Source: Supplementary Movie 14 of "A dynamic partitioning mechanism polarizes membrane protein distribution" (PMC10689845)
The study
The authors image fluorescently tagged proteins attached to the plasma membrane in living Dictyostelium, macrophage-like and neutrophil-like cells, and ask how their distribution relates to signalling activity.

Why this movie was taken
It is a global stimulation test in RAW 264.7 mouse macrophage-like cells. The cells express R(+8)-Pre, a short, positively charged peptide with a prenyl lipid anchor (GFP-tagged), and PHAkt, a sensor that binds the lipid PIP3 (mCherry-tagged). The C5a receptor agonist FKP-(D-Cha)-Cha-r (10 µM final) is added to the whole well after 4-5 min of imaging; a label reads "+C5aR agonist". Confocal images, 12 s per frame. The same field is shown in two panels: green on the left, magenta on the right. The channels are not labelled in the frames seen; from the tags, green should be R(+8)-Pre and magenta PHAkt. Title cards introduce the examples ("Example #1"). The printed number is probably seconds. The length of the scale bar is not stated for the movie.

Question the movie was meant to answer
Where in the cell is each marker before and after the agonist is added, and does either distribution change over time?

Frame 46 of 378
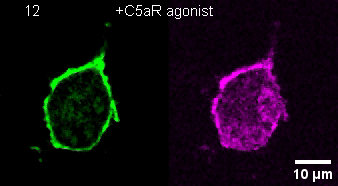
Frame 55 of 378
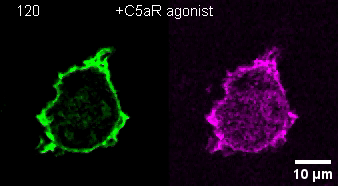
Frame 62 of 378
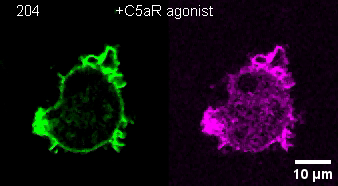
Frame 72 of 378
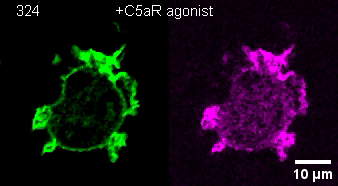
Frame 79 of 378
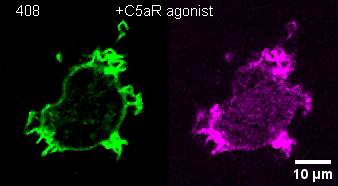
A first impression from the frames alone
The charge-sensitive peptide stays in the most PIP3-rich membrane and is bright there, with no visible zone of exclusion. Seen: R(+8)-Pre continuously outlines both cells while PHAkt jumps to the membrane, and it is bright in the same ruffles where PHAkt is strongest (frames 62, 72, 87, 97, 244). Background expectation: a peptide that reads surface charge might leave membrane where activation lowers that charge. Inference: global activation may not remove enough charge to release it, its prenyl anchor may dominate, or it may be locally depleted per membrane area while folding hides the loss. A protein that slides between membrane regions without entering the cytosol would look like this, and so would no redistribution at all.

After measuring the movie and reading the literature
Charge-sensing peptide stays bright in PIP3-rich macrophage ruffles
In the two stimulated macrophage-like cells shown, a charge-sensing peptide that avoids PIP3-rich patches on the underside of the same cell type stays on the membrane and is bright in early PIP3-rich ruffles, but without a neutral membrane marker the movie cannot say whether a moderate local loss is hidden by membrane folding.

The movie has no neutral membrane marker, so the key test, R(+8)-Pre per membrane area, cannot be run. What follows concerns brightness in two cells.

The observation holds in 2 of 2 cells. C5a receptor agonist moves the PIP3 sensor PHAkt from cytosol to membrane within 12 s, while the charge-sensitive peptide R(+8)-Pre stays on the outline and is bright in the same ruffles. The panels are registered, and in cell 1 the two channels are unrelated along the outline before (rho 0.08) and at 1008 s (0.02), which argues against bleed-through; in cell 2 they were already related (0.47).

At 12-60 s, relative to its own baseline, R(+8)-Pre is higher in the most PHAkt-gaining quarter of the outline than in the least in 5 of 5 frames in each cell, median 1.35 and 1.80 fold; 5 and 4 of those exceed every pre-stimulus frame. That quarter never drops below baseline then. In cell 1 the contrast persists in 39 of 40 frames to 600 s.

Other results count against a strong claim. A shift test gives 6.7% for cell 1. In cell 2 at 132-600 s only 15 of 40 frames exceed the pre-stimulus range, the PHAkt-rich quarter is at 0.79 of baseline, and rim totals fall to 0.64-0.87. Most peaks in the bright quarter are clipped early.

Exclusion is visible elsewhere: in Movie 7 the PIP3-rich quarter of the ventral membrane has 0.57-0.87 of the R signal in the PIP3-poor quarter, 8 of 8 frames. When I imposed a 40% loss on the PHAkt-rich quarter, the early excess vanished in 5 of 5 frames in cell 1, but in only 2 of 5 in cell 2, and a 20% loss would mostly pass unseen.

Folding is the economical cause, but inferred. Thin ruffles of cell 1 exceed the smooth rim in 41 of 47 frames and never reach twofold, so full retention and moderate loss both fit. The smooth rim dims as the cell spreads and partly recovers. Interior signal rises briefly in both cells without a simultaneous fall in the wide rim mask.

The paper reports membrane retention, plots cytosolic intensity from 12 cells, and its image panel shows both markers in ruffles. Its other figures show exclusion from ventral waves and weak signal in Dictyostelium protrusions. Apparent enrichment from folding is known. What remains new is a local measurement in two cells, not evidence against exclusion.

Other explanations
1. Uniform response (about 20%, overlaps the best explanation): nearly all membrane becomes active, leaving no other region to move to, as the paper's model expects. For: Movies 12 and 13 behave alike. Against: PHAkt here is patchy.
2. Real per-area loss hidden by folding (about 30% that some exists): for, Movie 7 exclusion, thin ruffles never reaching twice the smooth rim, weak test power for moderate loss, and cell 2 at 0.79 of baseline later. Against: 0/5 early frames below baseline in the PHAkt-rich quarter of either cell.
3. Real per-area enrichment (about 6%): for, thin-ruffle R rises with PHAkt, frame-level rho 0.49 (n = 47), cell 1 only. Against: thicker pieces hold more of both, and frames 165-194 have high PHAkt but R ratio 0.84.
4. Partial cytosolic release (under 10% as main effect): for, transient interior rise on a fixed mask, 19.8 +/- 0.9 to 23.0 (cell 1) and 13.1 +/- 1.4 to 23.4 (cell 2), and a small early bump in the paper's 12-cell plot. One band measure also dipped about 7% in cell 1 at 12 s. Against: a wider rim mask did not fall with it.
5. Bleed-through, misregistration, display (under 5%): against, checks. Cell 2 outlines were already correlated before (0.47), so this control is clean only in cell 1.

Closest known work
Nearest opened: PMC6679585. In C. elegans zygotes filopodia locally brighten membrane-bound molecules, fully explained by topology, and the authors name ruffles and folds as the same problem. Same: apparent enrichment from membrane shape. Different: no charge sensor, no stimulated macrophage.
PMC10689845 (source, opened): same data; retention reported.
PMC8355319 (opened, passages): Akt PH sensor accumulates in macrophage ruffles, with a membrane marker. Different: no charge sensor.
PMC12380181, PMC12111861: search openings only. The source's ref. 9 on surface charge was not reached.
Left as new: only the local measurement that this peptide is not visibly lost from early PHAkt-rich rim and ruffles in 2 RAW cells, in contrast with ventral waves.

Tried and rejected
Cytosolic release as main cause: the moving-mask interior rise shrank to about 16% in cell 1 on a fixed mask but stayed about 78% in cell 2 (10 grey levels); not matched by a simultaneous rim fall. PHAkt recruited to arcs already rich in R(+8)-Pre: rho 0.16-0.39 in cell 1 at 12-24 s, -0.22 and -0.08 in cell 2, inconsistent. Bleaching as sole cause of cell 1 rim dimming: partial recovery argues against; not excluded in cell 2. Movie 8 as strong positive control: mostly 0.86-1.02. The 212-piece p value: dropped, pieces not independent; replaced by frame-level values, themselves serially correlated.

